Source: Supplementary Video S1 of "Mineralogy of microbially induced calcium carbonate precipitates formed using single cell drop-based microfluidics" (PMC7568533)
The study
The authors enclose single cells of E. coli MJK2, engineered to express GFP and make urease, in water-in-oil drops about 25 µm wide. Drops hold growth medium with urea and calcium at several calcium levels. Urea breakdown raises pH and can drive calcium carbonate precipitation; drops are followed for 4 days by confocal microscopy.

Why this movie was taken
To watch living, fully hydrated drops for a short time with all channels overlaid, without drying or sectioning. Drops are imaged in a microfluidic chamber (DropSOAC) at ambient temperature, 20x air objective. Grey: brightfield. Green: GFP, bacteria. Red: signal excited at 405 nm with no added dye, a channel meant to detect calcite by autofluorescence. The reflection channel (apparently white) shows light bounced off solid material. One panel; 22 frames covering about 2 min of acquisition. Calcium level and day are not stated for this movie; no scale bar or clock.

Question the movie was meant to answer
Where are the bacteria relative to solid material in the drops, and does this change over a couple of minutes?

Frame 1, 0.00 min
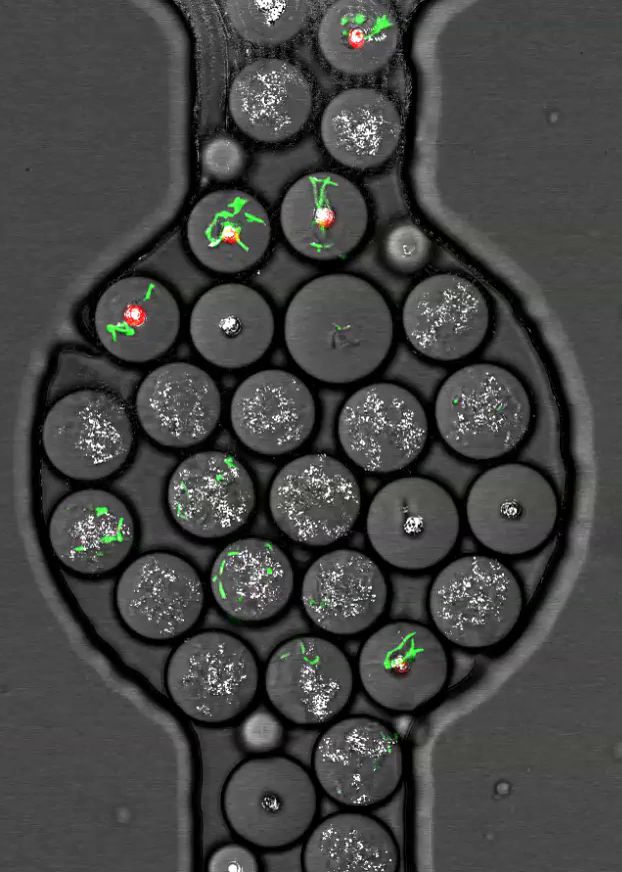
Each drop is a tiny closed culture, founded by at most a few urease-making E. coli. Urease splits urea into ammonia and inorganic carbon; the ammonia raises pH, shifting the carbon toward carbonate, which can precipitate with calcium. In other work, the negatively charged bacterial surface often serves as a nucleation centre (PMC6789151). The movie asks whether living cells sit on or apart from the solid, and whether that arrangement shifts within minutes.

Growth and precipitation are already well under way, and the drops have reached different outcomes. In several, GFP-positive bacteria form strands and clumps touching or surrounding one compact solid that reflects light and emits under 405 nm excitation. That signal alone cannot identify calcite: in the authors' depth series of other drops, similar emitting solids lie toward the drop bottom, where their caption places vaterite. At the nominal drop width, many strands exceed a normal E. coli rod, suggesting chains or filamentous cells. Many other drops hold scattered reflective grains with few or no visible GFP cells, and some hold a compact solid without either fluorescence. Those drops may never have received a cell, or their bacteria may be dead, dim or out of focus; ammonia crossing the oil could also have driven precipitation there, as reported for cell-free drops beside ureolytic ones (PMC13089103). The largest drop shows only a trace of GFP and little solid, so mineralization clearly varies between drops.

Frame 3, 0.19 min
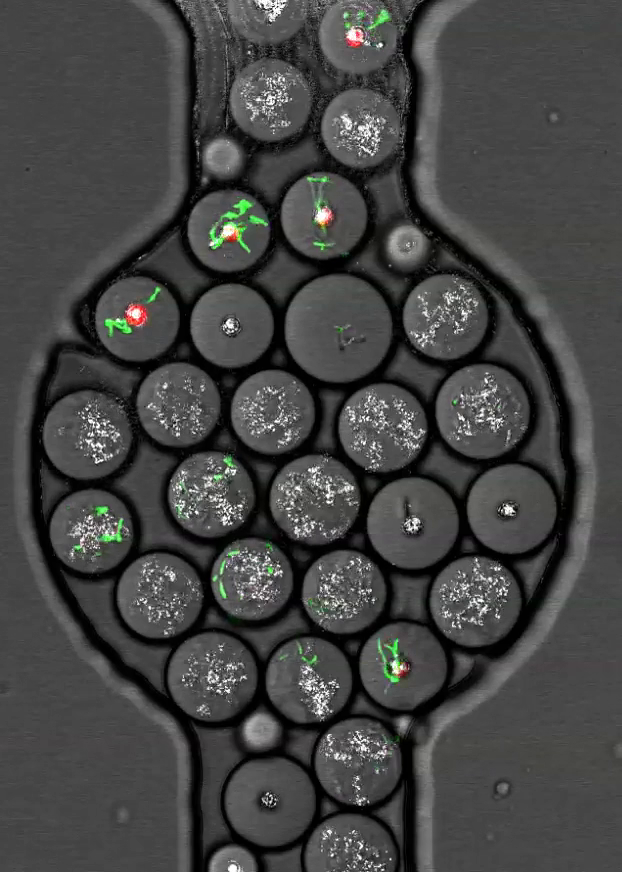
The bacteria and their mineral move together as one loose body inside the fluid drop. In the lower drop with a compact fluorescent solid, the GFP strands swing steadily counterclockwise by about 65 degrees, from leaning sideways to nearly upright, within about 11 seconds. They keep their forked outline and their contact with the solid, so the cells are probably attached to it or tangled around it. Growth is far too slow to explain this; E. coli needs at least about 20 minutes to divide. Flow inside the drop or flagellar thrust could turn the cluster, and these frames do not separate the two.

In an upper drop, the strands above the solid fade along their middles, most likely by tilting out of focus. In the uppermost fluorescent drop, the GFP above the solid falls by about half while a reflective tail attached to the solid swings clockwise by about 20 degrees, so that cluster is turning too. The scattered grains, and the cells near the rims of those drops, barely shift. In the authors' depth series of other drops, grains spread through several micrometres above the level of the compact solids, so here too they may be held in a loose network or at the oil interface rather than settled. One compact solid without GFP carries a dark strand, possibly dim or dead cells, so lack of GFP need not mean lack of bacteria.

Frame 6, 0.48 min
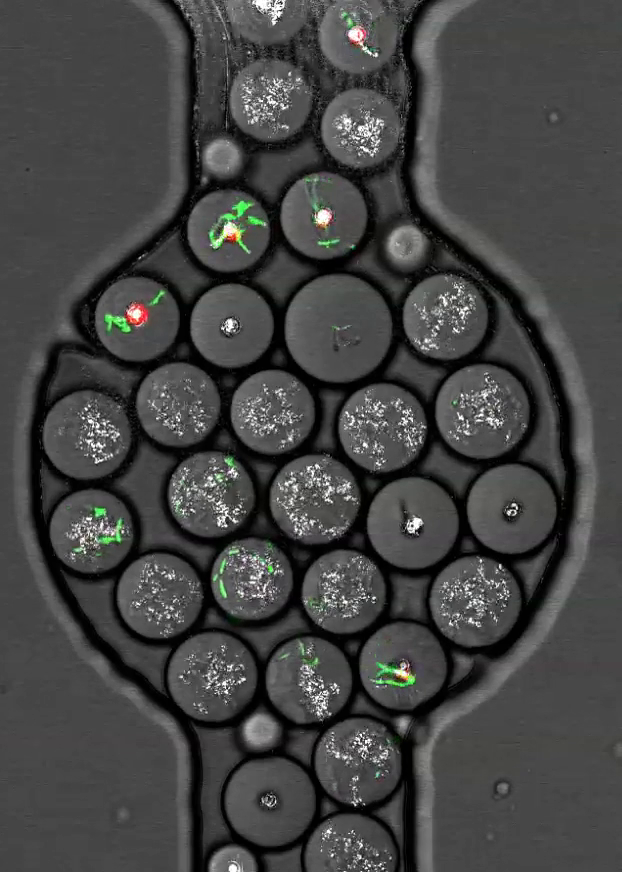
The lower cluster turns as one body under a persistent torque. Over about 17 seconds its GFP strands continue counterclockwise by about 65 degrees, from upright to sideways. The solid moves with them, from beside the strands to above them, as expected if cells and mineral are mechanically coupled. Thermal jostling of something this size should cause only about ten degrees of random turning, so flagellar thrust or circulation within the drop is more likely. Material in neighbouring drops turns by no more than about ten degrees, some of it the opposite way, which argues against a shared chamber flow, though local circulation or rotation of this drop remains possible.

In the uppermost fluorescent drop, the GFP to one side above the solid disappears while the reflective tail, already in view, swings further clockwise to point obliquely down. Turning that carries the strands out of the focal plane explains both better than GFP loss would. The dark strand on the GFP-negative solid tilts first clockwise, then back past its starting angle, and stays attached; the faint branched material in the largest drop also reorients slightly. No growth or new mineral is evident.

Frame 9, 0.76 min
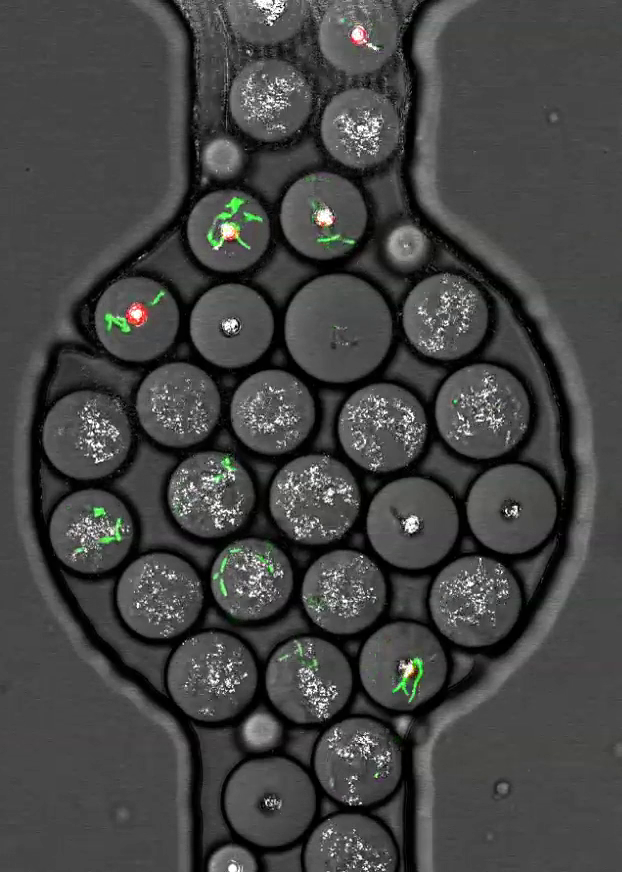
The lower cluster stays under a sustained turning force and still behaves as one body. Its GFP strands swing from sideways to pointing downward, about 80 degrees more, and have made about two-fifths of a turn since 0.19 min. The turn stays counterclockwise and the strands keep their contact with the solid. Motile cells held at a fixed angle on the mineral could give such a steady torque, but circulation within the drop could too.

In the upper drop whose solid lies between two GFP groups, the strands above the mineral fade while those below brighten. Opposite changes in one drop point to tilting through focus, not bleaching or death. In the uppermost fluorescent drop, GFP nearly disappears while the solid stays, probably for the same reason.

The dark strand tilts counterclockwise by nearly 30 degrees with its solid, so movement does not require visible GFP. Grains rearrange in at least one GFP-negative drop, and in other drops the contents turn by a few degrees, so slow internal motion is common. Most cells at the drop rims stay put, and no growth is evident.

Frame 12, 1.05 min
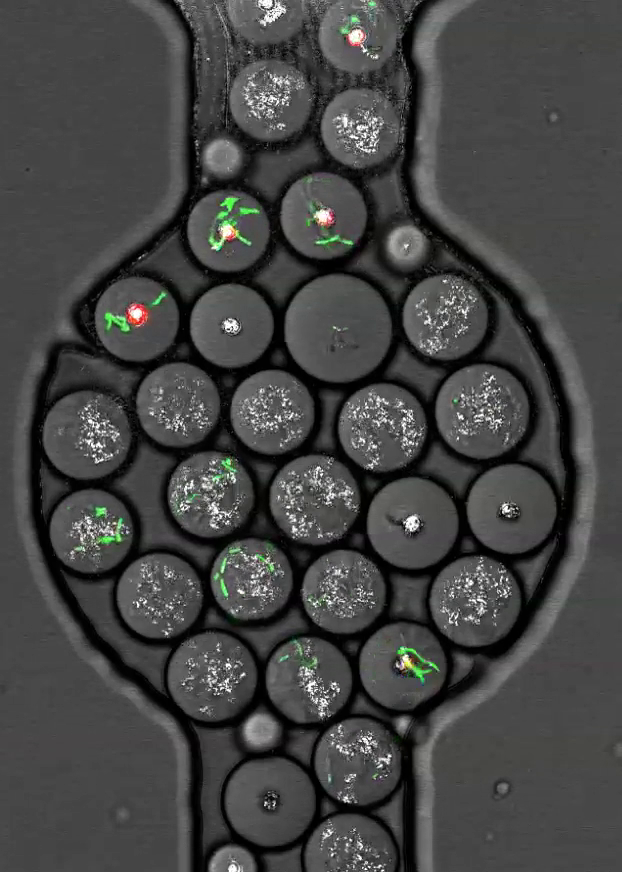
The bacteria and mineral in the lower drop are still turning as a single body. The GFP strands swing nearly 80 degrees further counterclockwise, from pointing down to pointing outward and slightly down, for a little over three-fifths of a turn since 0.19 min. Each step goes the same way and the strands stay against the solid, so the coupling holds. Flagellar thrust and circulation both remain possible. The turning probably does little to feed the cells, because urea and calcium can diffuse across a 25 µm drop in well under a second.

In the uppermost fluorescent drop, GFP patches return above and beside the solid after nearly vanishing. New GFP could not be made and mature that quickly, so this supports tilting through focus rather than signal loss or death. In the upper drop where branched strands surround the solid, the strands turn counterclockwise by about 10 degrees, much more slowly than the lower cluster.

The dark strand tilts about 20 degrees counterclockwise, still attached to its solid. Most cells at the drop rims hold their places, and neither growth nor new mineral is evident.

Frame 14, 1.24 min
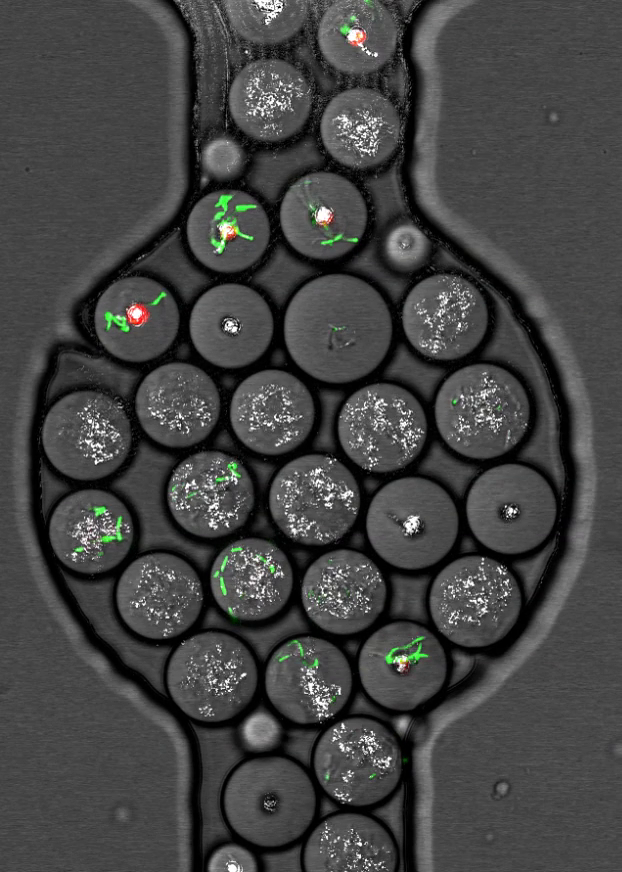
The lower cluster is still driven one way: its GFP strands swing about 60 degrees counterclockwise in 11 seconds, from outward and slightly down to outward and up, for roughly four-fifths of a turn since 0.19 min. The rate has stayed between about 4 and 5 degrees per second, as expected when a nearly constant torque works against viscous drag. A faint strand with little GFP, on another side of the solid, turns with them, so dim or dead cells are probably attached too. By rough estimate, the off-centre thrust of one swimming E. coli would suffice, though circulation within the drop is not excluded.

The dark strand on the GFP-negative solid offers a contrast. It tilts clockwise by roughly 10 degrees, reversing its last counterclockwise move, so it seems to wander, perhaps by thermal motion, rather than being steadily driven. Most rim cells keep their places. GFP brightens in many drops in a single frame, just as the texture of the whole picture changes; that step belongs to the recording and reports neither new expression nor refocusing.

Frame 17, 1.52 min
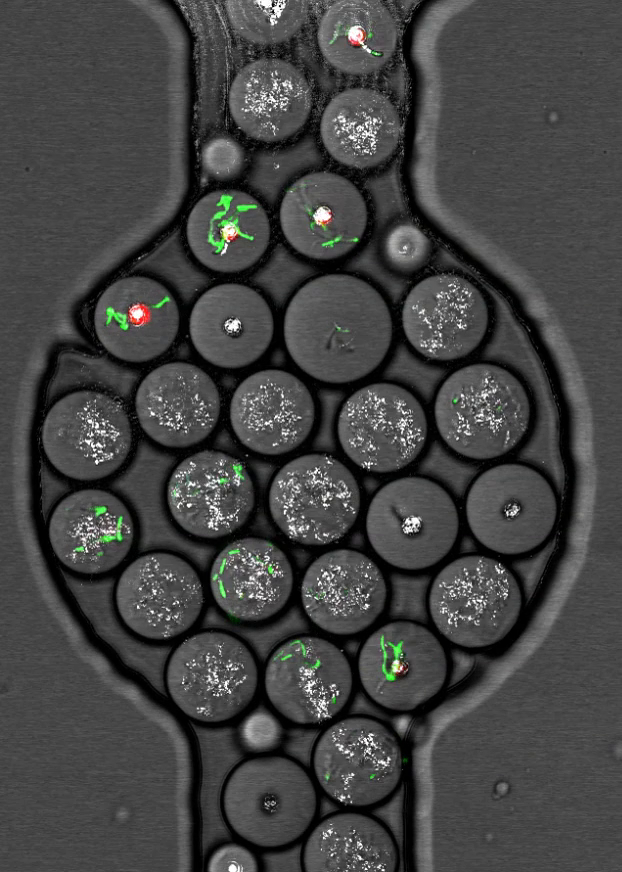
The lower cluster has now come almost full circle as one body. Its forked GFP strands swing nearly 70 degrees counterclockwise in 17 seconds, from outward and up to just past upright, close to where they stood at 0.19 min. The rate is still near 4 degrees per second, and the faint strand on the opposite side sweeps with them. Keeping the same outline against the solid through a whole turn is strong evidence for firm attachment or entanglement, though it does not show whether flagella or circulation provides the torque.

In the uppermost fluorescent drop, GFP appears along the reflective tail as the patch above the solid fades, so the cluster has probably tilted again. The tail therefore probably carries bacteria, either mineral-coated or reflective themselves, and reflection alone need not mean bare mineral.

The dark strand tilts about 15 degrees further clockwise. Most rim cells keep their places, and no growth or new mineral is evident.

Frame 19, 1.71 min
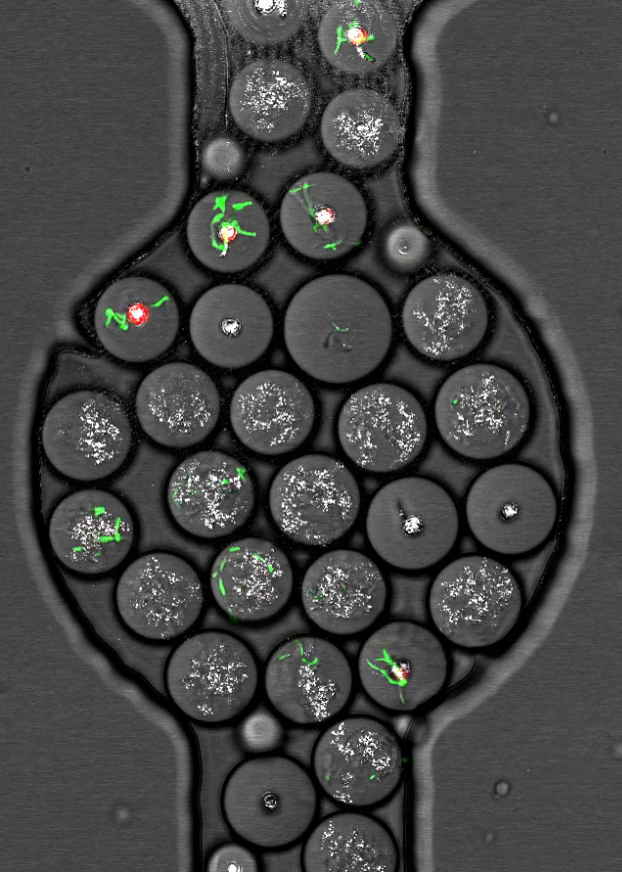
The lower cluster starts a second lap under the same steady torque. Both arms of its GFP fork turn by about 45 degrees counterclockwise in 11 seconds, still near 4 degrees per second, from just past upright to leaning sideways and up. The faint strand on the far side swings with them, from obliquely down to straight down, so bacteria and mineral still behave as a nearly rigid body.

The dark strand moves the other way, about 20 degrees clockwise toward upright. Opposite senses in different drops argue against one chamber-wide rotation, though not against circulation inside each drop. For a particle only a few micrometres across, thermal motion could still explain this smaller turn.

In the drop with GFP strands on both sides of its solid, the upper strands brighten as the lower ones fade, probably by tilting through focus. In the uppermost fluorescent drop, GFP returns beside the solid and stays on the tail, which swings further clockwise to point more steeply down; strands leave and enter focus as that cluster turns. Most rim cells stay put, and no growth or new mineral is evident.

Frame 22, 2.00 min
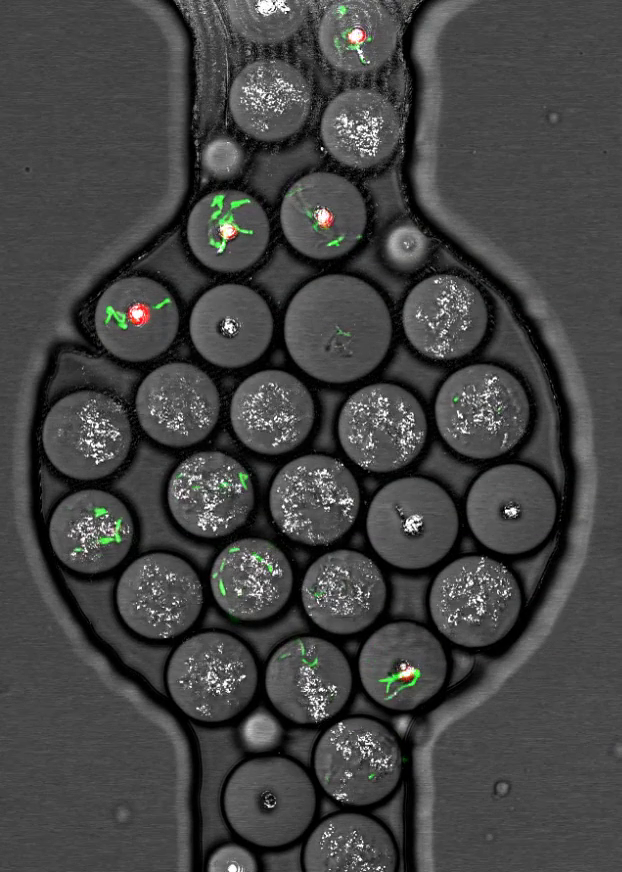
The lower cluster keeps turning under the same one-way torque. Its GFP fork swings about 70 degrees counterclockwise in 17 seconds, from sideways and up to sideways and down, still near 4 degrees per second. That makes about 1.3 turns since 0.19 min, with the strands still against the solid. The faint strand on the far side drops from view, as it did at the same orientation one lap earlier, so the turning axis is probably tilted and carries that strand out of focus or behind the solid each time.

The dark strand tilts back counterclockwise by 10 to 20 degrees, another reversal that fits thermal wandering better than steady drive. In the uppermost fluorescent drop the GFP beside the solid fades, and in the drop with GFP on both sides the upper strands fade while the lower ones persist, probably another tilt. In one grain-filled drop, the GFP clump at the rim and the grains turn together clockwise by about 10 degrees, so rim cells are not all fixed and can move with the mineral.

Over two minutes, then, orientation changes, while cell–mineral contact largely persists. The torque's source remains unresolved, and no growth or new mineral is evident.

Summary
Each drop is a closed culture in which urease-making E. coli split urea; the resulting ammonia raises pH, favouring carbonate and its precipitation with calcium. By 0.00 min this chemistry had already produced different outcomes. In five drops, GFP-positive strands touch or surround a compact solid that reflects light and emits under 405 nm excitation. Many others hold dispersed reflective grains, some with GFP cells near the rim, and a few hold compact solids with neither fluorescence.

Over two minutes the material moved but did not visibly grow. From 0.19 to 2.00 min, the lower cluster turned counterclockwise about 1.3 times, at 4 to 5 degrees per second, with its strands still against the solid. Attachment or entanglement would explain this, but the source of torque is unresolved. Several other drops turned at least ten times more slowly: two GFP clusters counterclockwise by about 35 to 50 degrees, and another cluster and the contents of two grain-filled drops clockwise by about 30 to 40. The reflective tail of the uppermost cluster swung clockwise by about 80 degrees. A dark strand on a GFP-negative solid turned both ways, about 12 degrees per 6-second step, as thermal motion allows. GFP strands faded and returned, most likely by tilting through focus. Most rim cells held their places.

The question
Partly. In drops with compact, 405 nm-emitting solids, bacteria lie against or around the mineral, and some strands extend into the fluid. In grain-filled drops, visible bacteria lie among the grains or near the rim, and many such drops show none. Over two minutes, orientation changes but contact largely persists, most clearly in the lower drop at 0.00, 0.48, 1.05, 1.52 and 2.00 min. A single focal plane cannot separate true contact from overlap, or show cells buried inside solid. Dim or dead cells may be missed, and neither fluorescence nor reflection identifies the mineral; the authors' caption to their depth series places vaterite at the drop bottom, where emitting compact solids lie. The movie cannot show whether cells nucleated the solid or joined it later.

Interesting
1. All five compact solids with 405 nm signal have GFP cells beside them; four fully visible compact solids without that signal lack GFP. The authors' depth series of other drops agrees: nine solids with GFP cells emit strongly, while eight in drops without GFP in any plane emit only weakly. The emission may come partly from trapped cells or organic matter, or mark a different mineral; the cause is a guess. Raman and emission spectra of individual solids, with abiotic controls, would test it.

2. The lower cluster's fast, one-way turn suggests flagellar thrust from attached cells, with moderate confidence; elsewhere, swimming E. coli rotate micrometre-scale objects steadily for minutes (PMC13086583). The slow turning of whole drop contents shows that circulation or drop rotation may also act. Non-motile mutants and tracer beads in the same drops would separate them.

3. Nearly all drops contain either one compact solid or many grains. Grains may reflect rapid, widespread nucleation, and compact solids slower nucleation or ripening; ammonia from neighbours could contribute, since precipitation in cell-free drops beside ureolytic ones has been reported (PMC13089103). The contrast is clear, the explanation speculative. Following drops from encapsulation with a pH dye, and varying their spacing, would test it.

